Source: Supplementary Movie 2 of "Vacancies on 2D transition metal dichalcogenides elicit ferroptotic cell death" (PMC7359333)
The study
The authors expose cultured human cells, bronchial epithelial BEAS-2B and macrophage-like THP-1, to nanosheets of two-dimensional materials (WS2, MoS2, WSe2, MoSe2, BN). They measure cell viability and ask how any effects on the cells arise.

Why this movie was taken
It is one of three time-lapse movies used to compare cell morphology over time under different treatments. This one appears to be the reference treatment with TNF-α plus cycloheximide (CHX), without nanosheets; the other two show WS2 and the drug doxorubicin. A related viability test used 100 ng/mL TNF-α and 1 μg/mL CHX, but the dose in the movie is not stated. The cells are probably BEAS-2B, though the movie caption does not say so. It is a single greyscale transmitted-light view with no evident fluorescent marker. An orange arrow is drawn on the frames; its meaning is not explained. No clock or scale bar is visible in the frames supplied, and frame interval and duration are not given.

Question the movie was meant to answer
How do the shape and behaviour of individual cells change over time under this treatment?

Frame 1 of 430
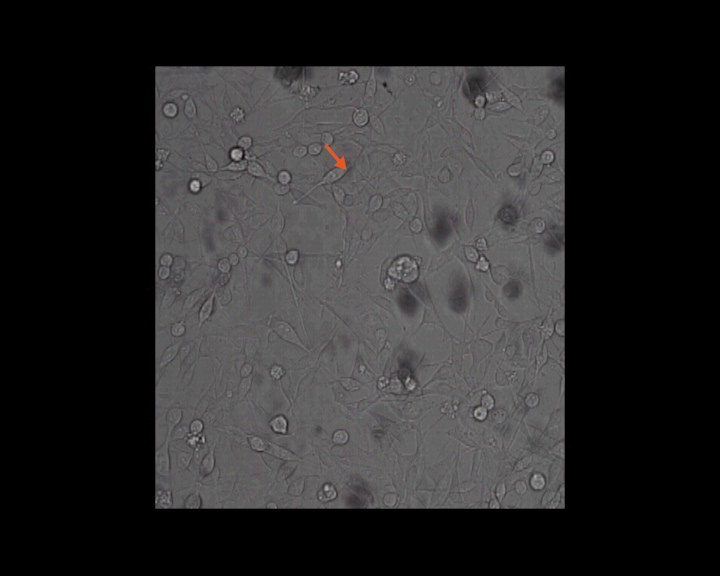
These are adherent human cells, probably BEAS-2B bronchial epithelium, living on a flat surface that they grip through integrin adhesions and hold their shape against with actin and microtubules. In other work, TNF-α binding to TNFR1 usually does not kill such cells, because NF-κB drives synthesis of protective proteins such as cFLIP. Cycloheximide blocks translation, so short-lived cFLIP runs out and caspase-8 can start apoptosis. Executioner caspases then cleave adhesion and cytoskeletal proteins and ROCK1, whose unrestrained actomyosin contraction makes cells round up and bleb. The movie asks how individual cells pass through those shape changes, as a reference for death under other treatments.

The population is already mixed. Many cells remain thin, spindle-shaped and anchored by long processes, including the one at the arrow, with a smooth outline and visible nuclear detail, so its adhesion and membrane look intact. Others are smooth and round, which could mean early detachment, mitosis or incomplete spreading; one frame cannot separate these. A few are knobbly clusters of small lobes, consistent with apoptotic blebbing, and one large body is filled with vesicle-like structures, perhaps a dying cell or a clump. Some death has therefore probably begun, although without the treatment start time or an untreated control it cannot be attributed to TNF-α/CHX.

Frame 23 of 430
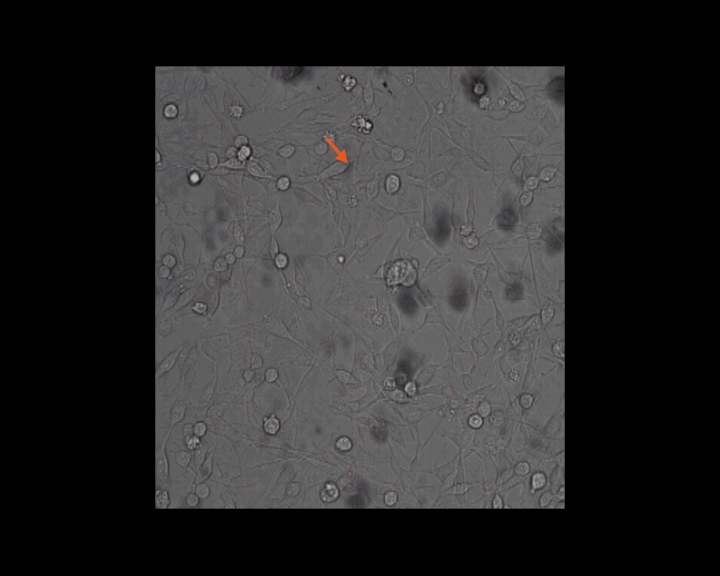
Individual cells are now going through the execution phase of apoptosis one at a time, while neighbours stay spread. The large smooth, round cell above the arrow kept its outline at first, then abruptly broke into a rosette of blebs and more slowly shrank into a compact, refractile cluster of lobes. This sequence fits caspase-activated ROCK1 driving cortical contraction, followed by water loss and fragmentation, and it makes rounding before death the better reading for that cell than mitosis. A smaller round cell at the arrow's tail begins blebbing only at the end, and a bright round cell in the cluster to its left becomes lobed. Such staggered onset probably reflects cell-to-cell differences in remaining cFLIP and caspase-8 activation.

The arrowed cell has pulled in much of its long trailing process but remains elongated, smooth and attached. That could be ordinary tail retraction during migration or early weakening of adhesion; without blebbing, it cannot yet be called dying.

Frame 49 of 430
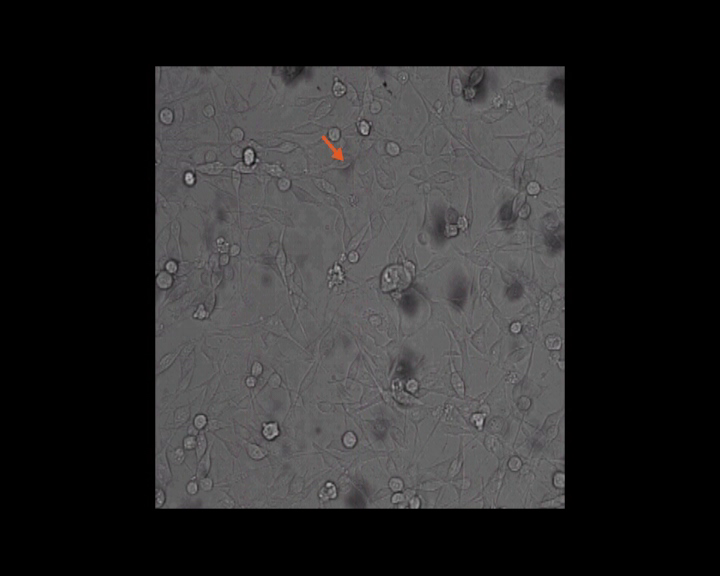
Cells are taking opposite routes out of the rounded state. The cell that blebbed above the arrow has drawn its lobes into a compact, bright body with a few small blebs, consistent with continuing water loss and condensation. Beside a chain of smooth round cells, a new cluster of lobes forms while those neighbours stay unblebbed. Another large bleb rosette appears abruptly nearer the middle, so commitment remains cell by cell, with fast execution and slower compaction, as expected once executioner caspases activate.

The large oval cell below and right of the arrow, by contrast, rounds a little, loses its refractile edge over about ten frames and flattens back among its neighbours without blebbing. The lens-shaped cell beside it was already separate, so this is probably re-spreading rather than division. Re-spreading needs working integrins and actin, so some rounding is reversible and not death.

The arrowed cell becomes thinner and flatter instead of rounding, which makes its earlier tail retraction more likely migration or reshaping than early apoptosis. The small blebbing cell at the arrow's tail can no longer be matched securely to the smooth round one there.

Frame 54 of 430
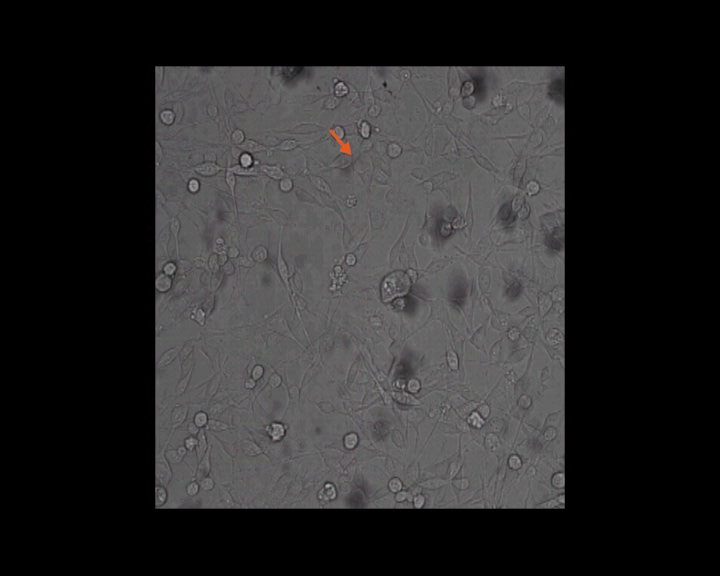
Death here is in its slow packaging phase, while other cells are still only starting to let go of the surface. The condensed cell above the arrow keeps its dense core, but small lobes now stand off on both sides and one looks like a separate sphere; probably blebs are pinching off as apoptotic bodies, though a thin tether could be unresolved. The bright cell in the chain to its left shrinks from an oval to a smaller, rounder body, consistent with continued water loss. The large rosette nearer the middle instead stays loosely lobed, so compaction does not follow blebbing on a fixed schedule.

Lower left of the arrow, a faint cell overlapping a spindle-shaped neighbour gradually becomes sharply round and shifts away from it. It does not bleb, so this could be mitotic rounding or early detachment.

The arrowed cell regains a thicker, lens-shaped body and stays attached. Its earlier thinning was therefore reversible, which supports migration or reshaping over committed apoptosis.

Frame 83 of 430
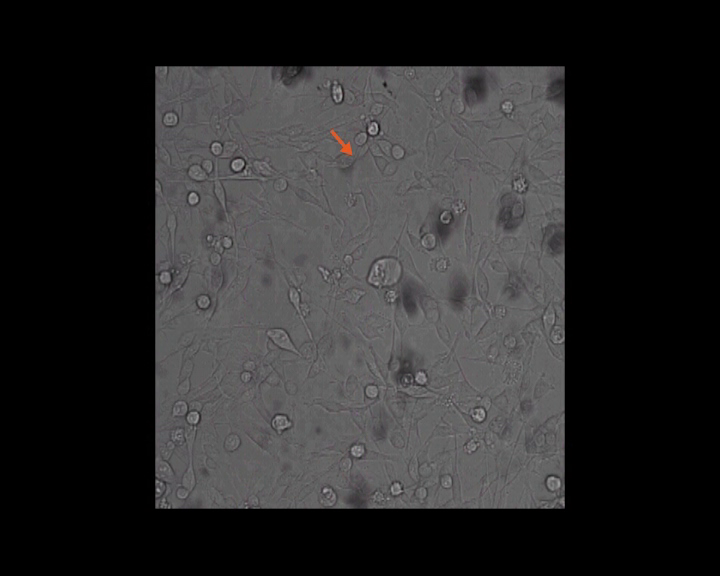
Dying cells are now diverging after blebbing, while others are only starting to shorten. The loose rosette near the middle briefly draws together and then scatters into separate fragments, probably apoptotic bodies, whereas the condensed cell above the arrow becomes smaller and rounder. Near the upper right edge, a new rosette appears abruptly, probably from the smooth round cell there, so execution is still starting cell by cell.

The large vesicle-filled body swells into a smooth balloon with its granular contents pushed to one side. That is opposite to apoptotic shrinkage and could be secondary necrosis, with water entering as ion control fails, or a growing vacuole; membrane rupture is not visible.

Left of centre, a spindle cell gathers its body into a rounded head on a long tail, which fits weakening adhesion or migration. The arrowed cell stays attached, and the smooth cell at the arrow's tail shifts beside the condensed one without blebbing, so rounding alone still does not predict imminent death.

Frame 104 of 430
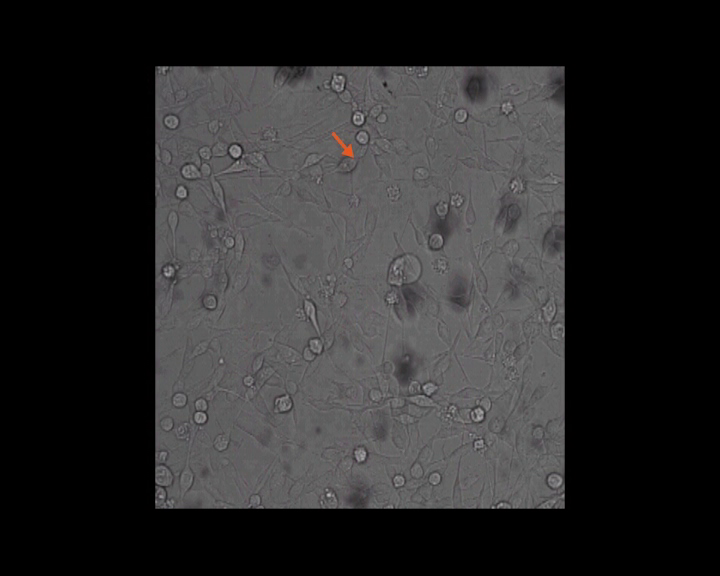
Apoptotic execution is reaching more cells, including some that had not been seen as isolated smooth spheres. Among the thin, overlapping cells left of the arrow, a faint textured patch turns into a bleb rosette late in the interval, so prolonged rounding does not seem to be required before blebbing. The bright oval cell near the upper edge also becomes lobed only at the end, consistent with slow caspase build-up followed by rapid cortical contraction, probably through ROCK1.

The condensed cell above the arrow drifts away from its small satellite bodies, as expected once adhesion is weak. The smooth cell beside it becomes rounder and sharper-edged without blebbing, so it may be detaching.

The ballooned cell keeps a smooth envelope with its granules to one side; its persistence argues against immediate rupture, but secondary necrosis and a large vacuole remain possible. The arrowed cell thickens but keeps its tapered attachment, as does its left neighbour, so neither is visibly committed to death.

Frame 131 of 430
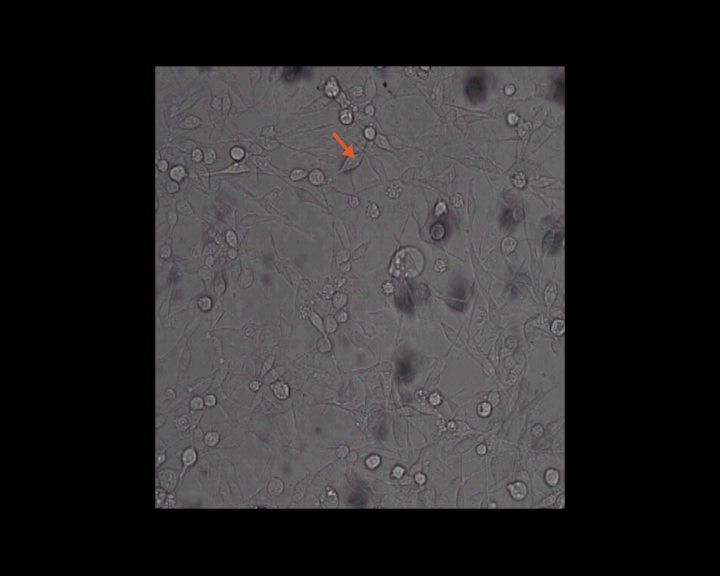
Cells that have already blebbed are now compacting, while others are only starting to round up. Toward the lower right, a rough lobed cell becomes a smaller, smooth sphere early in the interval, and the nearby rosette shrinks into a tight cluster. Loss of ions and water through caspase-activated pathways is the likely cause. A smooth sphere can therefore come after blebbing as well as before it, so outline alone does not give the stage.

The arrowed cell's left neighbour, attached and tapered before, pulls in its processes late in the interval. It now sits beside a second rounded cell, probably the pale one that lay beneath it. Neither blebs, so this could be adhesion loss before execution, though mitotic rounding is not excluded. Below and right of the arrow, a new bleb rosette appears partway through.

The arrowed cell does the reverse, flattening into a long, tapered shape with visible nuclear detail, so its adhesion and cytoskeleton still work. The ballooned cell remains intact.

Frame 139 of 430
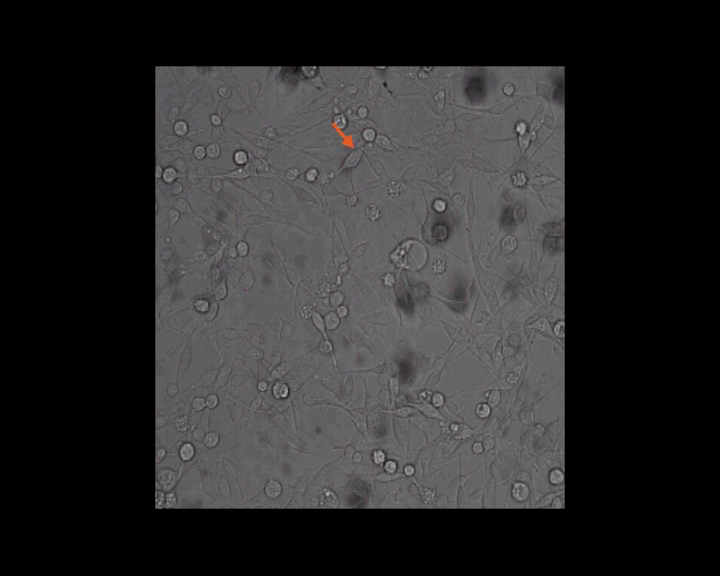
Some blebbing cells are now leaving the rosette stage quickly, while neighbouring rosettes stay lobed. Just above and right of the bright cell near the middle, a pale rosette becomes a smooth sphere within a few frames and does not bleb again. Its low contrast could mean bleb retraction, or swelling as membrane ion control fails; without a permeability dye these cannot be separated. The bright cell itself goes from pear-shaped to ragged and then to a compact sphere, which fits a short burst of cortical contraction followed by condensation. Smooth outlines after blebbing are thus seen again.

Left of the arrowed cell, the larger of the paired round cells condenses abruptly: within about two frames its width falls by roughly 15% and it becomes more refractile, while a pale, granular body is left at its side. It has no rosette stage, so this could be sudden water loss with shedding of part of the cell, or the sphere may have drawn off an underlying neighbour. The condensed cell above drifts apart from its former upper neighbour, as weakly anchored cells would. The arrowed cell thickens into a plump spindle again but keeps its tapered attachment and visible nucleus, so its reshaping still looks reversible. The ballooned cell stays intact.

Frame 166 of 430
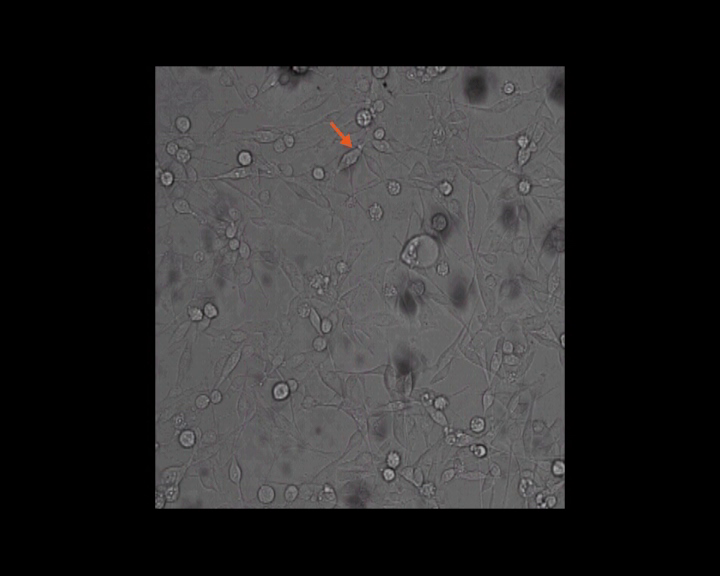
Several dying cells still have a working actomyosin cortex. The lower of the two rosettes to the right of and below the arrow quickly draws in to a bright, nearly smooth body and then regains lobes. Renewed blebbing implies a membrane that still holds pressure and probably enough ATP to drive myosin. A smooth outline can therefore be a pause, not the end of blebbing. The upper rosette shrinks more steadily into a small cluster.

A new rosette emerges among thin, spread cells to the right of the arrow, with no lasting smooth-sphere stage, again showing that prolonged rounding is not required. The round cell beside the arrowed one slowly shrinks without visible blebs, consistent with water loss. The large smooth cell near the right side does the opposite: from about mid-interval it grows a pointed base, loses its sharp rim and flattens into a pale oval over about fifteen frames. It probably re-spread, which needs working integrins and actin, so its rounding was not committed death.

The arrowed cell becomes shorter and more angular but stays attached and unblebbed, so it is not visibly committed to death. The ballooned cell keeps its envelope, again arguing against immediate rupture.

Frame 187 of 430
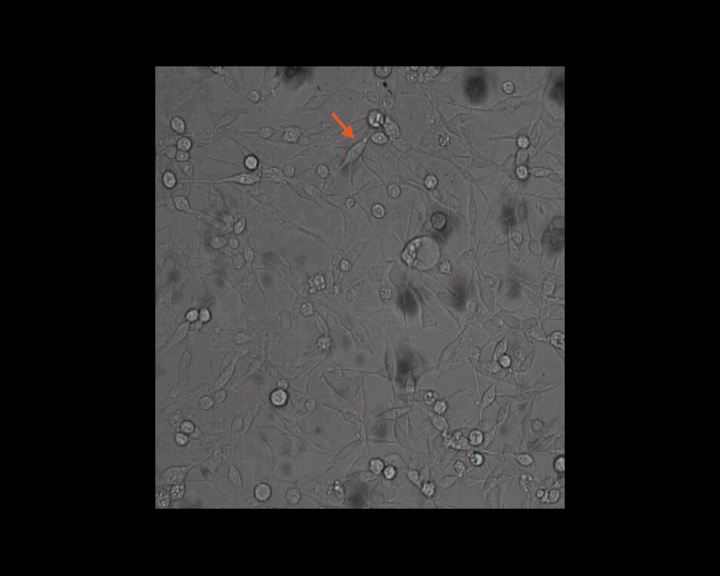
Dying cells are mostly compacting, while a few attached cells are only now losing their spread shape. Below and right of the arrow, the upper rosette draws its lobes into a nearly smooth sphere, and the lower one becomes a small knobbly ball, then smoother. This fits fading cortical contraction and continued water loss. The scattered lobes near the middle gather back into one tight cluster, so some that I called separate apoptotic bodies were probably still tethered.

The round cell beside the arrowed one gradually loses its refractile edge without blebbing. Its contents may be diluting as ion control fails, though a focus change could look similar. Farther left, a spindle cell first shortens, then becomes blocky and coarse late in the interval, perhaps early execution.

The smooth sphere by the condensed cell pales over about six frames, becomes pointed and then merges with the thin cells beneath it, which looks more like re-spreading than detachment or lysis. Its spindle neighbour shortens to a lens but keeps a visible nucleus. The arrowed cell re-elongates, so its contraction was again reversible.

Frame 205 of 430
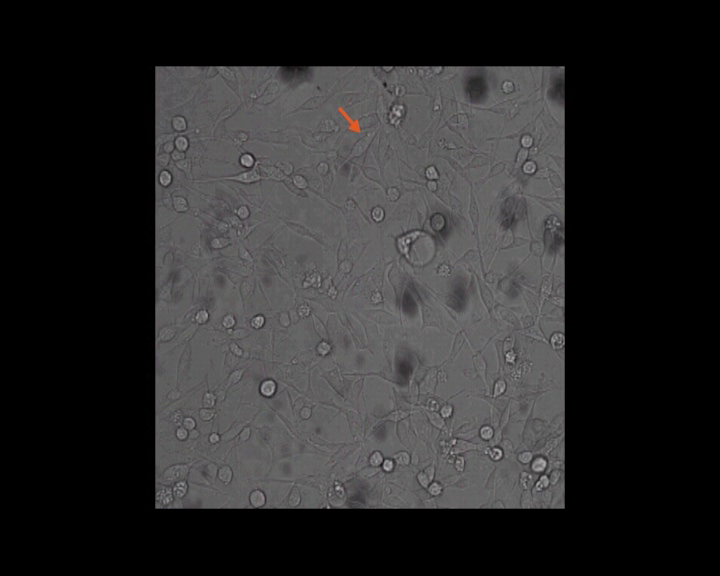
Apoptotic execution follows two tempos here. The pale, spread cell beside the condensed one above the arrow breaks abruptly into a rosette, with no smooth-sphere stage seen. The blocky cell to the left first rounds quickly into a smooth sphere, holds that shape for most of the interval, then becomes a pale, lobed cluster. That sequence supports the earlier guess of early execution: its adhesions probably failed before cortical contraction peaked. The new rosette drifts against the condensed cell until the two can no longer be told apart.

The lens-shaped neighbour is lost as a lens around mid-interval, and a thin, angular cell occupies its place; it probably re-spread, which would make its shortening reversible. Below and left of the arrow, a spindle cell late in the interval gathers into a sharp oval without blebbing, so mitotic rounding or detachment remains open.

The arrowed cell flattens and its edges fade, but it stays tapered and unblebbed, consistent with continued adhesion. The ballooned cell keeps its envelope.

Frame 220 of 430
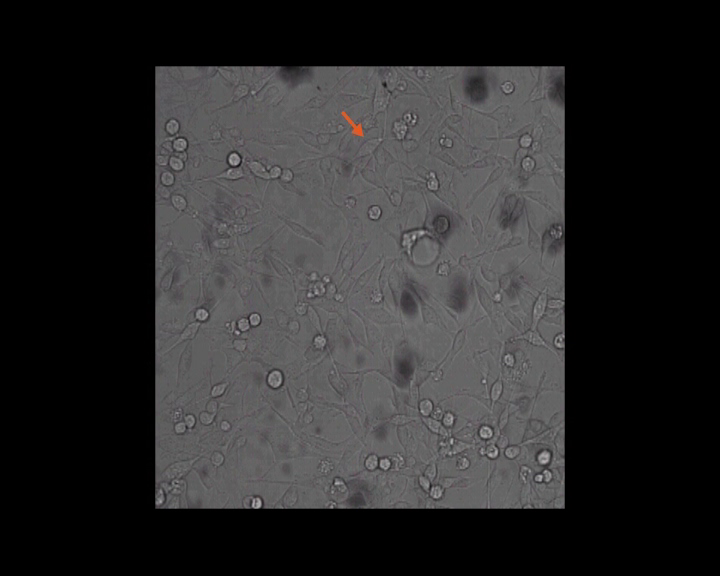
Cells that touch one another are still meeting separate fates. The flat, lens-shaped cell directly above the arrow, smooth and with a visible nucleus at first, becomes a knobbly patch early in the interval and keeps its blebs, so it probably enters execution straight from the spread state. The thin, angular cell beside the condensed one stays anchored and unblebbed, so the re-spreading I suggested for it has held.

The sharp oval cell below and left of the arrow neither blebs nor divides. A pale round cell that already lay beside the chain there moves against it and sharpens, leaving two touching round cells. Mitotic rounding and detachment therefore both remain possible for the oval.

Near the middle, the tight cluster loosens quickly into larger, smooth spheres around a lumpy core. Its lobes are probably swelling and separating into apoptotic bodies, though thin tethers may persist. The condensed cell and rosette above the arrow come apart again, so their merging was only contact. The ballooned cell's granules spread across the envelope, then retreat to one side, which fits a large vacuole in a still-active cell better than an inert necrotic ghost. The arrowed cell broadens into a wedge but remains anchored.

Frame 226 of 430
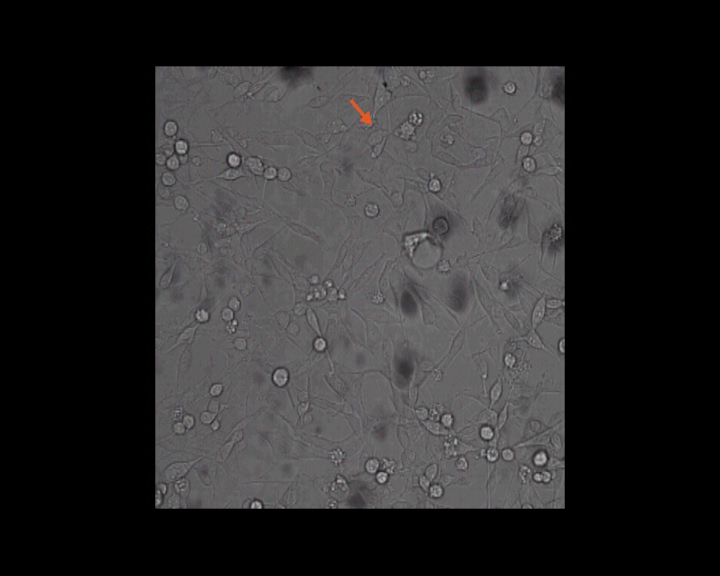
Two overlapping cells at the arrow are shortening at the same time. The arrowed cell pulls in the long end of its wedge within a few frames and becomes a shorter oval, but its outline stays smooth, its nucleus stays visible and a thin fibre still holds its far corner. Its adhesion is therefore weakening on one side only, and its earlier contractions reversed. A separate spindle-shaped cell just below it draws into a teardrop with a small bright knob at its lower end. That knob could be a first bleb or the tip of a retracting tail; no rosette has formed. The blebbing cell just above the arrow keeps its knobbly outline and becomes hard to follow only as the arrow moves over it.

Left of centre, two round cells and a lobed cluster swing together from a row to a near-vertical stack, as weakly anchored but mutually attached bodies would. To the right of the arrow, a compact pair of bright bodies dims to a crescent; late permeabilisation is possible, though a focus shift could look similar.

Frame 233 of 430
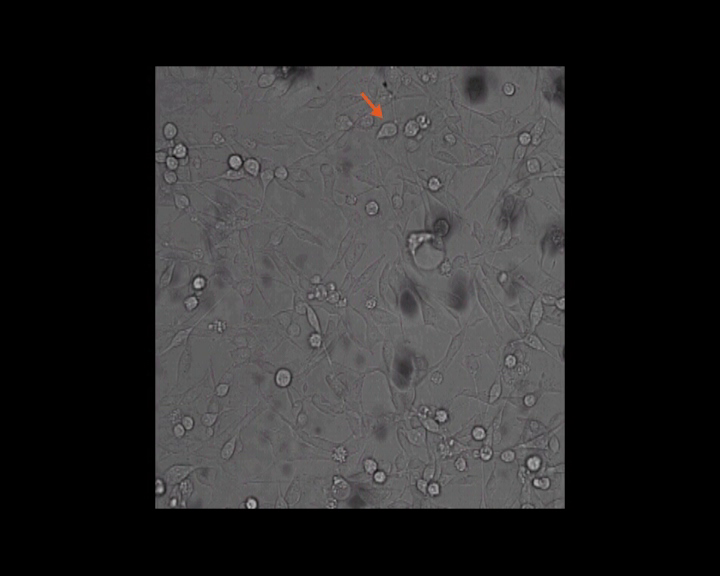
The arrowed cell is letting go of its distal end and gathering at its remaining adhesion. Its trailing process thins and is pulled in with a small bright tip, leaving a plump, sharp-edged drop with one point, up against the dying pair beside it. No rosette forms, so this may be contraction before execution or another reversible shortening. The teardrop-shaped neighbour loses its knob and flattens until it can no longer be followed, so that knob was probably a retracting tail tip, not a first bleb.

In the chain of round cells to the left, one smooth cell does the opposite: its lower process becomes distinct, then its body turns triangular and flattens. Re-spreading needs working integrins and actin, so this rounding was not committed death. Its coarse, lobed neighbour draws into a compact, smooth-edged body.

Above that chain, a faint lobed patch appears and within a few frames contracts into a small rounded body, probably a thin cell in rapid execution. The rosette beside the arrowed cell also becomes nearly smooth, which may again be only a pause in blebbing.

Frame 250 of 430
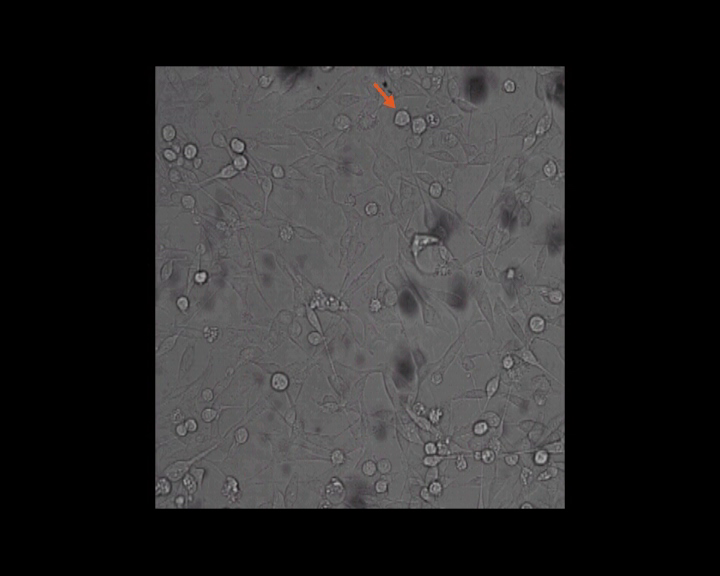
The arrowed cell has now lost its last visible anchor and become a nearly perfect sphere. Its point shrinks steadily rather than snapping back, and the edge sharpens as the body thickens, so adhesion is probably failing under continued cortical tension. This is its most complete rounding so far, but it still has no blebs, so mitotic rounding or another reversible shortening cannot be excluded.

The dying cell beside it breaks into a rosette again early in the interval, then smooths late. Its previous smoothness was therefore a pause, and its cortex could still contract. The faint cell behind the arrow becomes a wide ring of blebs and stays that way, while its round neighbour keeps a smooth outline.

Left of centre, a thin, tailed cell turns into a rosette within a few frames and then tightens slightly, again fitting abrupt execution. The loosened cluster near the middle draws back into a dense mass, so its spheres were probably not all free apoptotic bodies, as I had suggested.

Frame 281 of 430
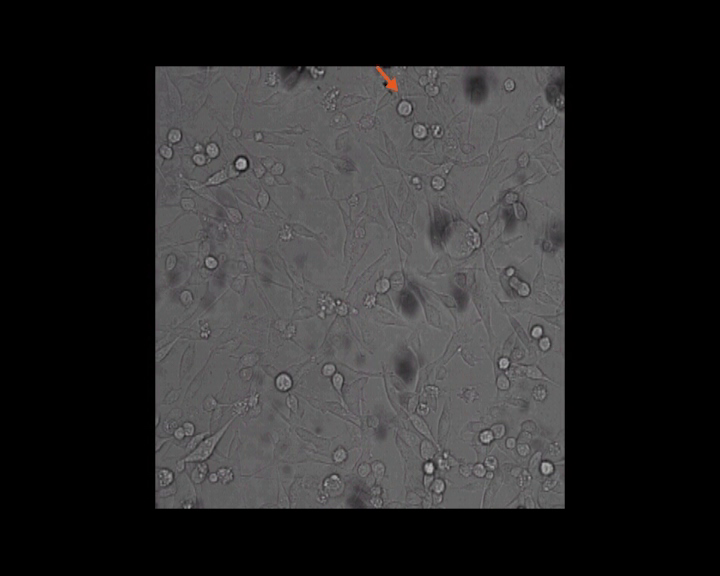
Cells that look alike when round are again heading for different fates. Toward the lower right, a large smooth sphere first shows dark bars across its middle, then a furrow cuts it within about two frames into two smaller touching cells that stay unblebbed. The bars fit aligned or separating chromosomes, so this is very probably mitosis finishing despite the treatment; the cell may have been committed before translation fell too far. Nearby, a thin, flat spindle cell shortens and roughens, then becomes a bleb rosette late in the interval without a visible smooth-sphere stage, while a brighter spindle beside it loses its taper and rounds without blebbing.

The arrowed cell stays a smooth sphere and drifts away from the dying pair. This fits weak anchorage, but with neither blebs nor a cleavage furrow, mitotic arrest and pre-apoptotic detachment both remain possible.

In the ballooned cell, the refractile cap of granules swings to the opposite side within about two frames, keeps its angular corner briefly, then spreads along that edge as the body shifts and rounds up. It probably lost an attachment and rolled, or its contents moved around a vacuole. Its envelope persists, so rupture is still not evident.

